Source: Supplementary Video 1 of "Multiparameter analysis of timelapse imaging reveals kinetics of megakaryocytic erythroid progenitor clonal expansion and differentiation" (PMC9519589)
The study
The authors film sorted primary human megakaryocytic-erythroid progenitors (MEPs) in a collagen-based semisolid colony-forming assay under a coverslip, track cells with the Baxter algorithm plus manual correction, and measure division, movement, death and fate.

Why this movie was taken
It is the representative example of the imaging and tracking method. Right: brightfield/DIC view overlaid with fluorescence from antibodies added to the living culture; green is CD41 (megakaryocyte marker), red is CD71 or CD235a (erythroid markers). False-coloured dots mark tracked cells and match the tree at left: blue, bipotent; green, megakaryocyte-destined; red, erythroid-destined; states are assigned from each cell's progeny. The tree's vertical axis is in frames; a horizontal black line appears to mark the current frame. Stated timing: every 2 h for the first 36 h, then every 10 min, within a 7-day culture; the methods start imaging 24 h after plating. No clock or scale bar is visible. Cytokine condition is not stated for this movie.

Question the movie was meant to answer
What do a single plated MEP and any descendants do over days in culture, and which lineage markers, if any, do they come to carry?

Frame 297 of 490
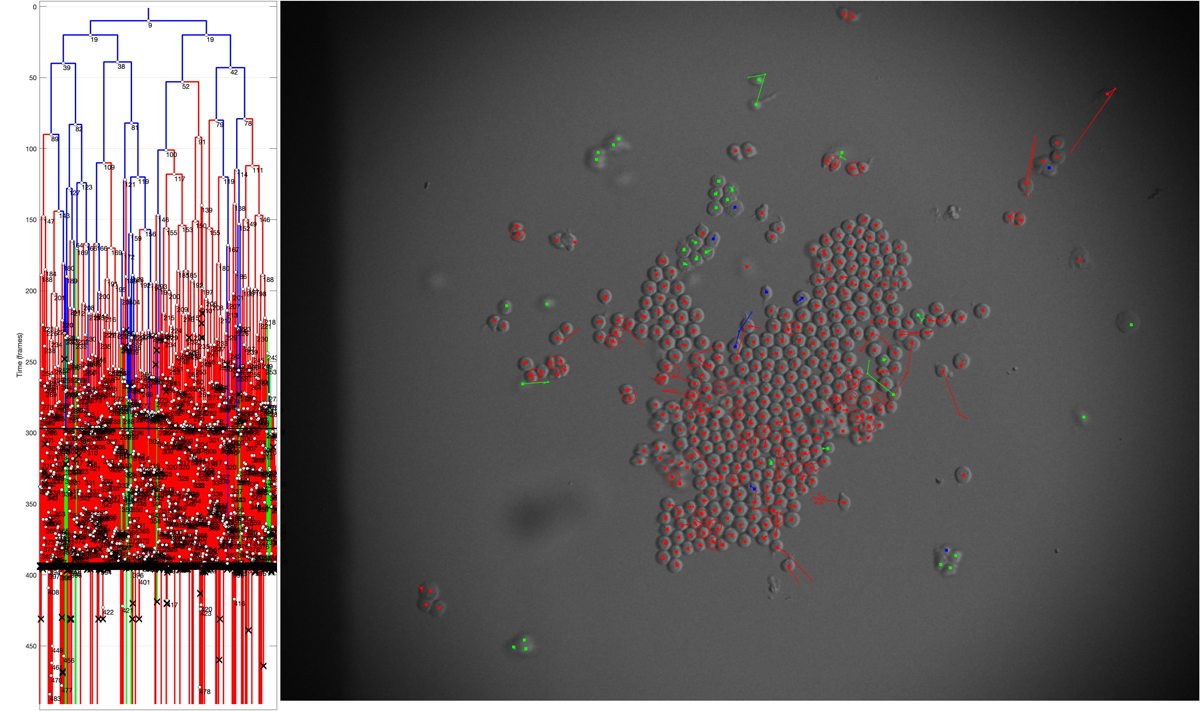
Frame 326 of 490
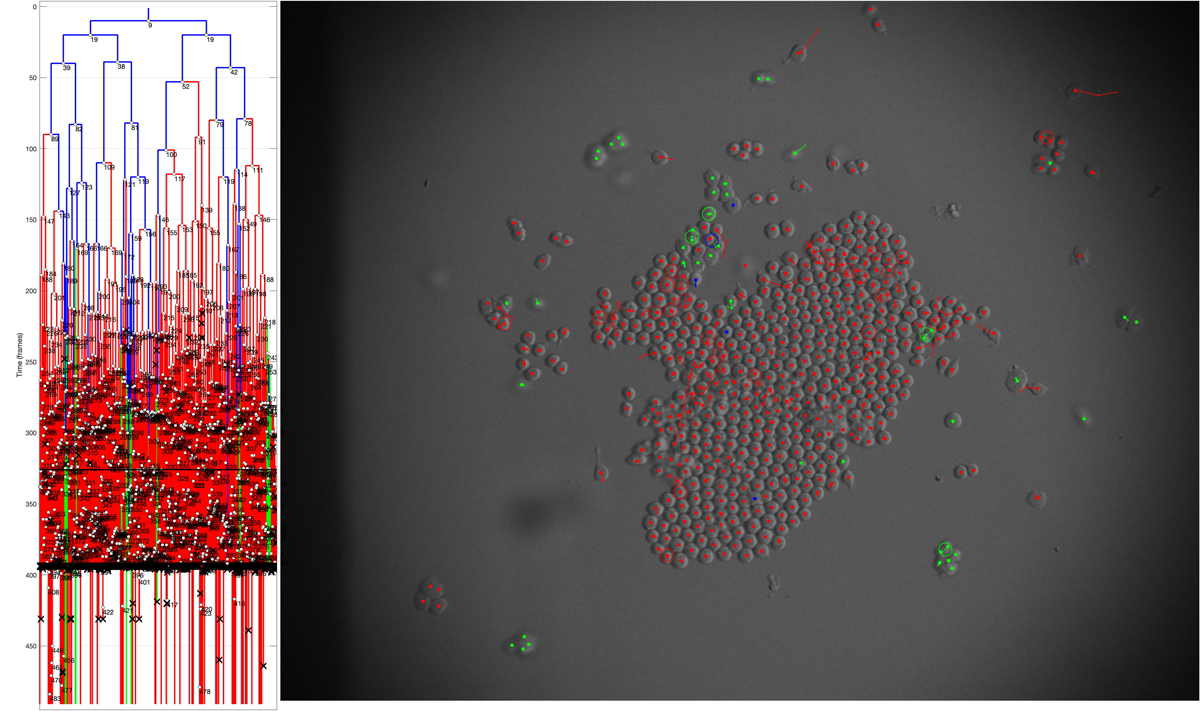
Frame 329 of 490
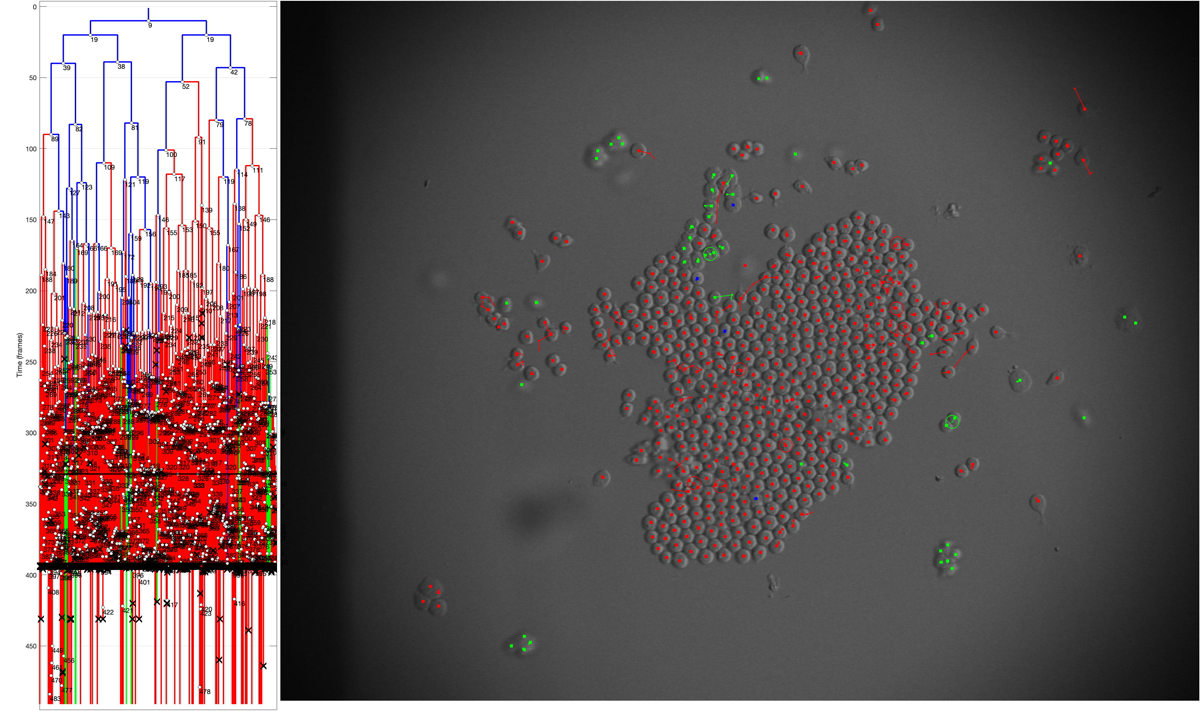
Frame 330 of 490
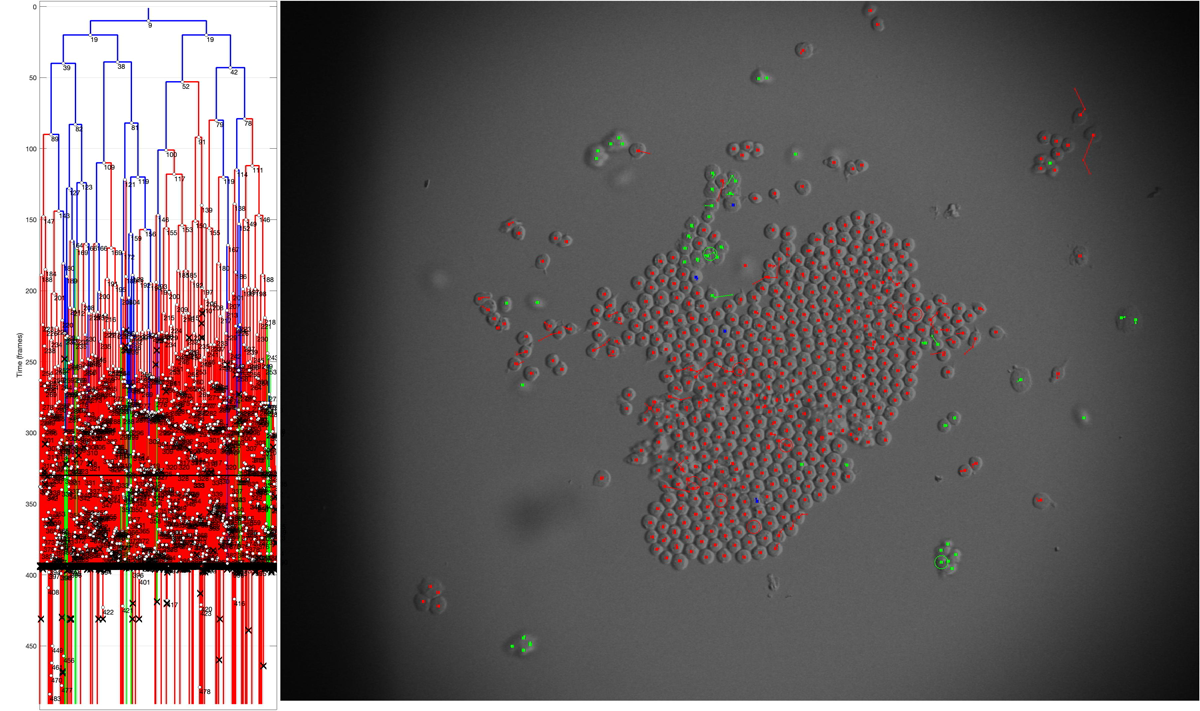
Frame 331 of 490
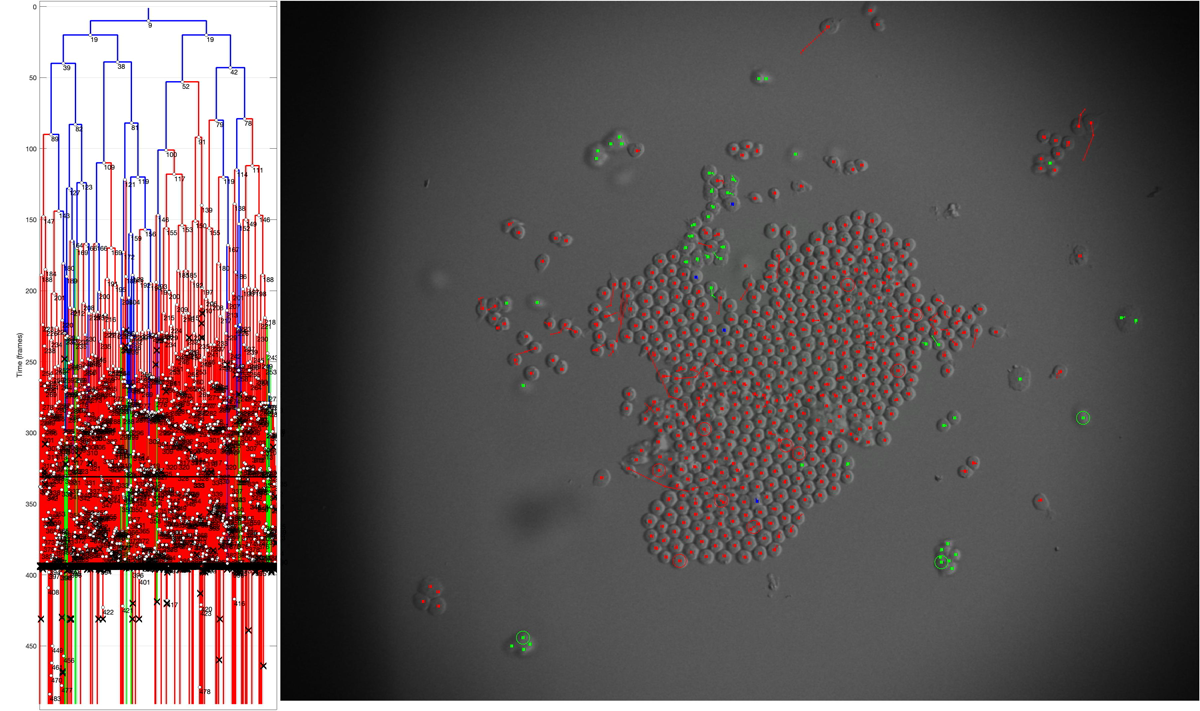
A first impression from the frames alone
A bipotent-tagged cell stays single for roughly 95 frames among dividing neighbours, then shows CD41 before its first marked division. Seen: one bipotent tag stays in the lower sheet in every sampled frame from about 297 to 392. A CD41 halo lies over it from about 364-378, and a division ring marks it at 392-393, just as tracking ends. Over the same interval the sheet around it becomes much more crowded. Inference: it may be a slow-cycling bipotent cell that keeps both options while displaying CD41. Alternatively, it is really a megakaryocyte that has left the division cycle, and its bipotent label rests on one questionable final division. Either reading matters, because this cell is the main support for late bipotency and for CD41 on an uncommitted cell.

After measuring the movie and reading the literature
"Late bipotent" cell is probably megakaryocyte-lineage
One cell (1 of 1 examined, in one movie) labelled as able to make both red cells and platelet-forming cells went about 84 frames without a marked division and stained for a platelet-lineage marker, but its last two marked divisions are doubtful, so it was probably already a megakaryocyte-lineage cell.

This concerns one cell in one movie. The decisive frames, 388-395, lie under tracking marks, and I found no control division to show how CD41 is normally shared. The conclusion is therefore a likelihood.

The reader saw something real but overstated it. A bipotent-tagged cell does sit in the lower erythroid sheet until dense tracking ends. It is not undivided from 297: a division ring marks it at 303-305. It then runs about 84 frames without a ring, while red tags in the field double from 401 to 802. It missed roughly one average doubling. At least one other blue tag ran nearly as long, so this is slow but not unique.

CD41 is on this cell: the green follows its own outline and reaches about 42 units above the sheet. Its time of appearance is not biological evidence. Background green steps up near 336, and green-tagged cells as a group begin to brighten at 344-348. I infer antibody addition; the cell may have carried CD41 earlier.

The bipotent label rests on the last frames. A ring at 388-390 gives green and blue; a second on that blue daughter at 391-393 gives red and green. Two cell cycles cannot fit 3 frames apart. CD41 stays one patch, and one large green cell is seen in every sampled frame to 490. The red daughter is near background CD41, although measured only on the side away from the green cell. A red-tagged neighbour on the cell's upper edge is crossed out at 381-383, and a round outline appears over the green footprint at 388. I infer, without seeing the path between, that this neighbour slid across and was recorded as offspring.

Some measurements go the other way. Integrated CD41 falls about 28% from 386 to 412. The round cell at 391 looks green, as a true daughter would. Rounding may be real mitotic entry. My two area measures disagree, so endomitosis is neither supported nor excluded by size.

I put a megakaryocyte-lineage cell at about 80% (60% neighbour mistaken for a daughter, 20% endomitosis or failed cytokinesis) and true bipotency at about 12%. The reader's second alternative is thus favoured. The paper already reports slower Mk-destined cycling, and sorted CD41-positive MEPs with some bipotency are known (PMC4855892). What remains is a caution about this one track; I did not count how often such labels fail, nor this cell's generation.

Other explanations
(a) A true bipotent cell dividing at 388-392 into erythroid and megakaryocyte daughters: about 12%. For: round outline, green tint of the round cell at 391, the CD41 fall, manual curation. Against: red daughter near background at 396-404, two rings 3 frames apart, one patch remaining.
(b) Endomitosis or failed cytokinesis recorded as divisions: about 20%. For: rounding, then one large green cell; by one threshold the CD41 area is larger afterwards (387 at 386, 379 at 387; 385-430 at 398-400). Against: by the in-filled measure it is smaller (551 at 387, 429 at 396, 366 at 420), and green lies outside the round outline at 388-390. The two area measures disagree, so size does not decide. This too would mean a megakaryocyte-lineage cell.
(c) CD41 light from a cell above or below: unlikely, because it follows the tagged outline at 352-387; depth was not measured.
(d) CD41 switched on at 345-364: cannot be claimed, since green-tagged cells as a group brighten together after a background step. Antibody addition is my inference. This cell's signal is higher than the group median (41.5 vs 13.1 at 384).
Remaining about 8%: other tracking mistakes.

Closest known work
Nearest opened: PMC9519589 (source; same movie). Same: Mk-destined cells cycle more slowly. Differs: the doubtful label of this cell is not discussed in what I read.
PMC4855892 (opened by passages): CD71+CD41+ human MK-MEP are 5.1% of MEP, bipotent but mainly megakaryocytic. So a CD41+ bipotent cell would not be new in kind; those were sorted cells, not tracked in a colony.
PMC13106940 and PMC11809811 (search abstracts only, not opened): division misassignment and identity errors are known to damage lineage trees.
PMC4835090 (abstract only): mouse CD9-high MEPs giving mostly megakaryocytic progeny.
Two searches for filmed megakaryocyte endomitosis found nothing comparable. Left as new: only the caution about this one track.

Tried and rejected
Identity swap in 306-387: none seen. Stage jump: sheet shift under 1 px per frame at 384-403, and 0.6 or less up to 397, yet the CD41 centroid moves about 10 px between 392 and 396, so a local rearrangement, unresolved under overlays. Dating CD41 onset: rejected. Clean outlines at 388-395: failed, as overlays hide them. CD41 sharing in other Mk divisions as a control: failed; few clean rings, and the hits at 393 are crosses at mass track termination. Cell size as a test of endomitosis: indecisive, two measures disagree.

